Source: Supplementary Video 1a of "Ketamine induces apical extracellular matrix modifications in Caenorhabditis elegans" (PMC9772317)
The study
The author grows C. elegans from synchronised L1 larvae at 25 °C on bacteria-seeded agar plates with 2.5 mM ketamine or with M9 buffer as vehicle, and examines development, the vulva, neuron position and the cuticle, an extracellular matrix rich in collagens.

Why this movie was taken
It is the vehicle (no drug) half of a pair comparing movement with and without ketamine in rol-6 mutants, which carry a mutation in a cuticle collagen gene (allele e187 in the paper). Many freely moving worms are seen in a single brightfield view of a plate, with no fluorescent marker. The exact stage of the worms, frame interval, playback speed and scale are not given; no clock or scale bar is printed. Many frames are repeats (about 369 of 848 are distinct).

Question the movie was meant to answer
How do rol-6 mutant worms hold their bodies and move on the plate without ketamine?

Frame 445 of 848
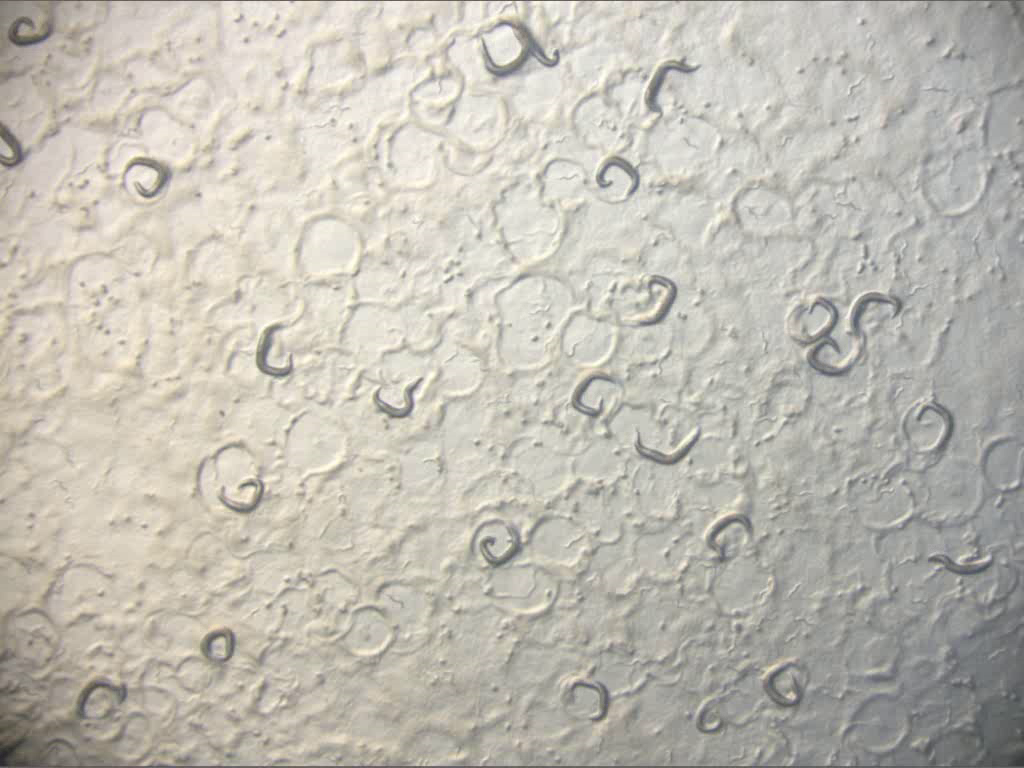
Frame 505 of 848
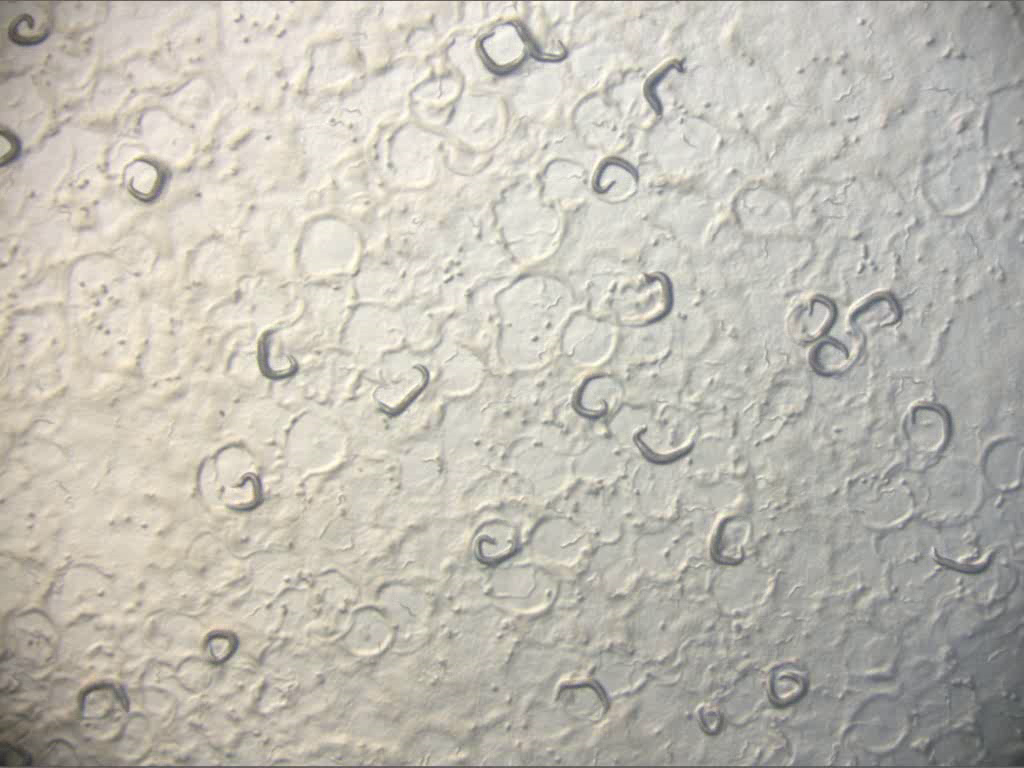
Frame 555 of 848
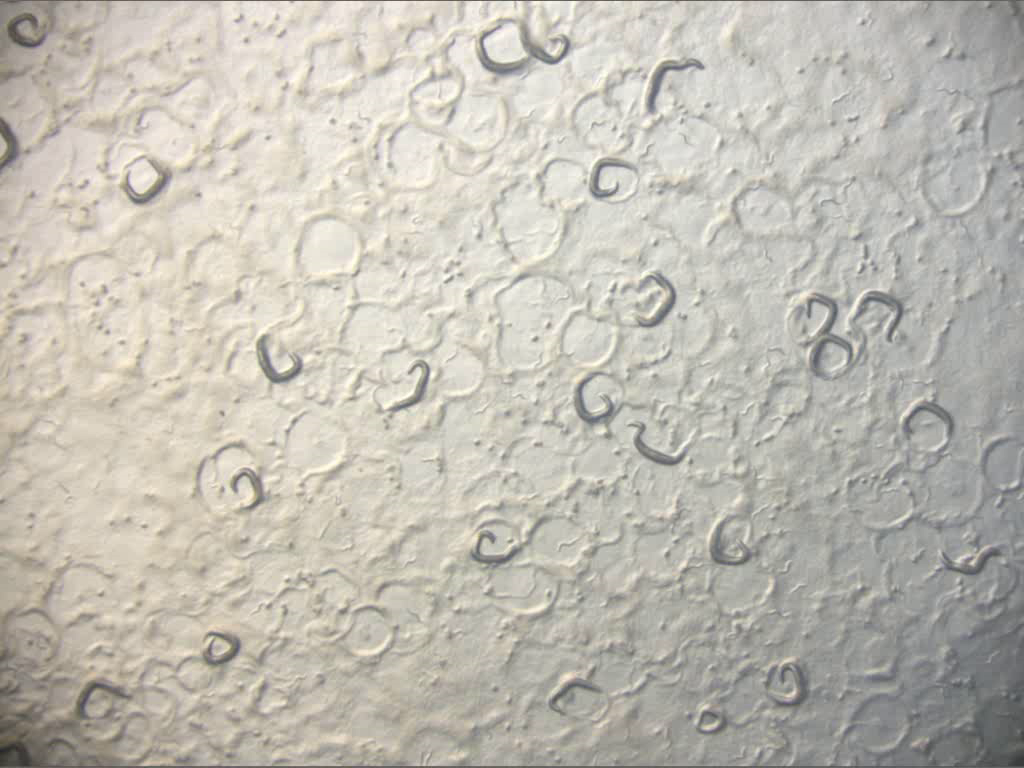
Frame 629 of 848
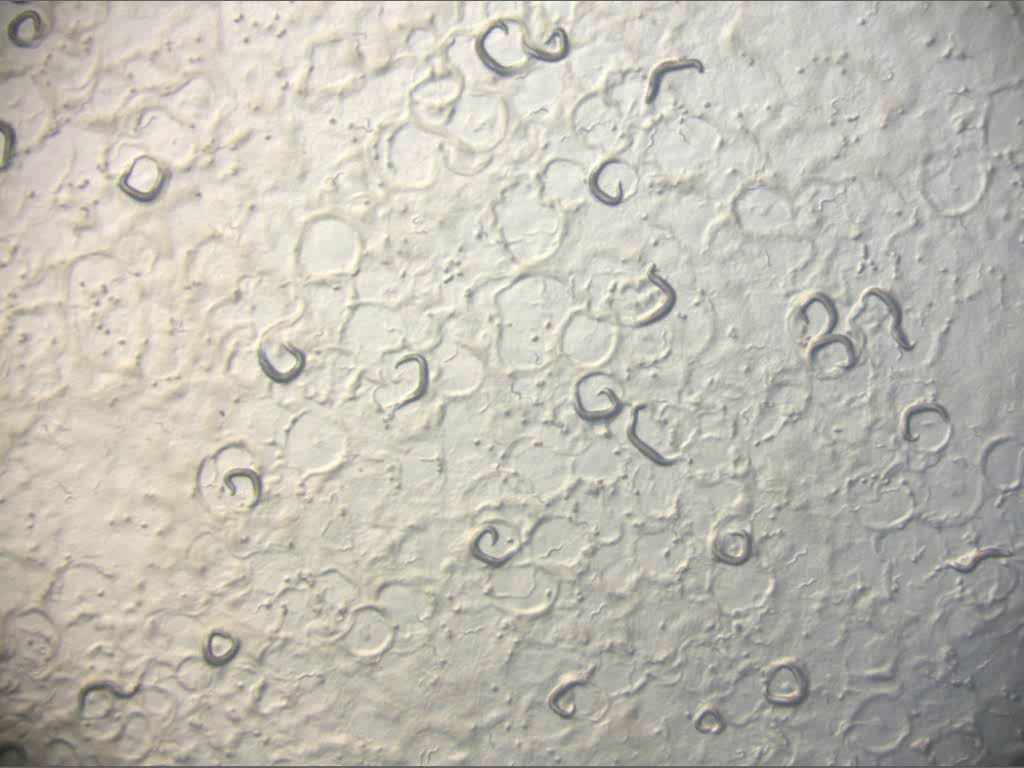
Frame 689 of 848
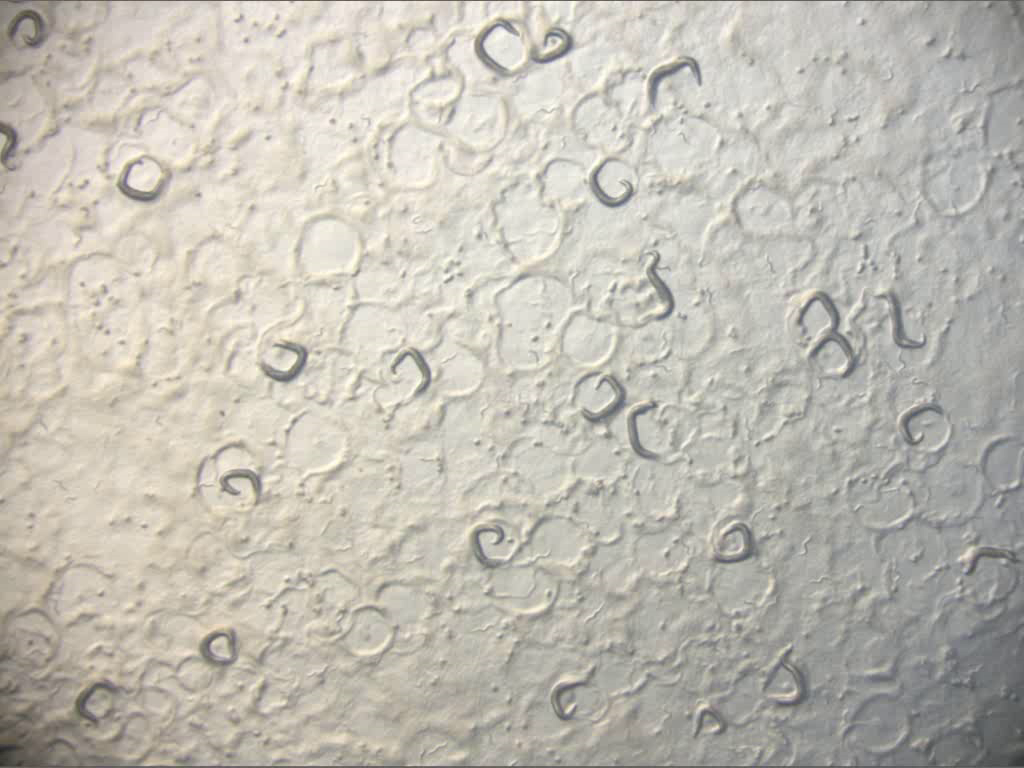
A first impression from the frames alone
Corners move backward on the agar, suggesting that coiled worms slip heavily while circling. Seen: coils become squares, pentagons or triangles, and the corners shift opposite to the body's sliding. Known: a worm crawling without slip leaves its bends nearly fixed on the agar while the body passes through them. Inference: the earlier notes give a fresh corner about every 60-80 frames in well-resolved coils, and about one turn over the movie for the upper-left coil. If that cadence holds for this coil, roughly 10-14 corners pass per turn, while only about 4-5 fit around the ring. More than half of each wave would then be lost to slip. Low travel would come from poor grip or a tilted bending plane as well as from circling. This goes beyond calling the wave intact.

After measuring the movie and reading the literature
Circling roller worms slip; shallow bends may contribute
Coiled worms with a twisted cuticle turned only about 20-50% of their body-wave speed into travel in all 16 coiled tracks measured in this movie; in two companion movies slip was greater where bends were shallower, but why these worms slip is not proven.

First, what is missing. There is no wild-type or left-handed roller movie, no side view and no grip measurement, and the test of cause fails in the main movie. What follows establishes slip; its cause stays open.

A worm crawling without slip leaves its bends fixed on the agar while its body threads through them. In the upper-left coil the leading end creeps clockwise while corners of the square or pentagon outline run the other way. Corners retreat at 1.55-1.87 degrees per frame in 5 of 5 windows, against roughly 0.4-0.5 forward for the body, a value partly by eye because the edge tracker stuck. A corner passes about every 60 frames, so about 13 pass per turn where fewer than four fit. The reader's arithmetic stands: slip is about 72-81% in this coil. The other two places named were not confirmed individually (a check missed one).

A second measure compared body sliding with curvature-wave speed. All 16 coiled tracks in this movie have v/w at or below 0.50, median 0.29; tracks may be fragments of one worm. Synthetic near-no-slip worms read 0.90-0.94. Coils in the rol-9 movies repeat it: 0.34 vehicle (7 tracks), 0.40 ketamine (6). Straighter tracks are better in rol-9 (0.49 and 0.71) and rol-6 ketamine (0.60), but 7 straighter tracks in the main movie still reach only 0.40.

The reader suggested poor grip or a tilted bending plane. In the two rol-9 movies another account does better: v/w follows wave steepness (rho 0.80 and 0.68), and a force-balance calculation needs similar drag ratios in coiled and straighter worms, 61 against 57 in vehicle. In ketamine, though, the coiled value is lower, 32 against 43, with overlapping spread. In the main movie the relation with steepness is weaker (0.48) and the model saturates; straighter worms slip despite steep waves. Poor grip in rol-6 is therefore not excluded, nor is hidden out-of-plane bending (all). I put shallow-bend geometry at 0.5.

The source paper scores percent rollers and shows a still with angular coils (Fig. 7). The passages and legends read have no slip or wave measure; Fig. 8, on muscle alignment, was not opened. The nearest paper opened says worms on plates slip very little; slip in rollers was not found, in a search of titles and abstracts that also missed a remembered mutant study. A decisive test would film wild type and both roller hands on fresh lawns, with a body mark and side view, and ask whether matched steepness gives matched slip.

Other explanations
1. Poor grip of the rol-6 body or lawn (the reader's suggestion): not excluded. For: straighter main-movie worms reach only 0.40 at steepness 0.145, against 0.49 at 0.133 in rol-9 vehicle and 0.71 at 0.189 in rol-9 ketamine; the coil drag ratio is lower in rol-9 ketamine (32 vs 43). Against: no lower ratio in rol-9 vehicle coils (61 vs 57), and main coils do better than the model. Not measured directly. Probability 0.2.
2. Tilted bending plane or rolling that hides part of the wave: untested, needs a side view; may also be why the visible wave is shallow, so it overlaps the geometry account. Probability as main cause 0.2.
3. Ring grooves or a liquid film: rings are seen on the vehicle lawns; they could help sliding or guide the body. Untested. Probability 0.07.
4. Artefact (repeated frames, drift, tracking): fixed background, agreement of two methods and synthetic controls speak against it; small worm size and excluded windows can still bias the main-movie value. Probability 0.03 for the slip itself.

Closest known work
Nearest opened: PMC2430527 (passages). It states that worms on plates move with very little slip while swimmers slip a great deal, and that lateral restriction turns bends into progress. Same: wave against travel. Differs: no rollers or coils in the passages read. Left as new: a measured v/w for coiled roller worms (16 rol-6, 7 rol-9 tracks) and its relation to bend steepness in rol-9.
PMC3391229 (passages): crawling trails on agar with a small amount of slip, curvature waves running back. Differs: slip treated as imperfection; no rollers in passages.
PMC4277086 (key words only): nothing useful on slip or rollers returned; its search abstract says waves change with medium.
PMC7341120, PMC10193146 (search abstracts only): roller genetics and mitochondria.
From memory, unopened leads: resistive-force theory (Gray and Hancock), and a Karbowski/Sternberg study of wave efficiency in C. elegans mutants, searched for and not found; it may already cover rollers.

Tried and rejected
First crops missed the coil; a later crop missed the worm left of the central pair. The first tracking run timed out; completed in a check. Half-sampled, smoothed main analysis weakened the wave and was redone. The trailing-edge tracker stuck after about frame 300. Autocorrelation gave no cadence; FFT did. A by-eye cadence near 40 frames was wrong. The main-movie force-balance fit saturates and supports nothing. My first draft said no coils had a lower drag ratio; rol-9 ketamine coils do (32 vs 43), and it left out the slipping straighter main tracks. Both are corrected here.

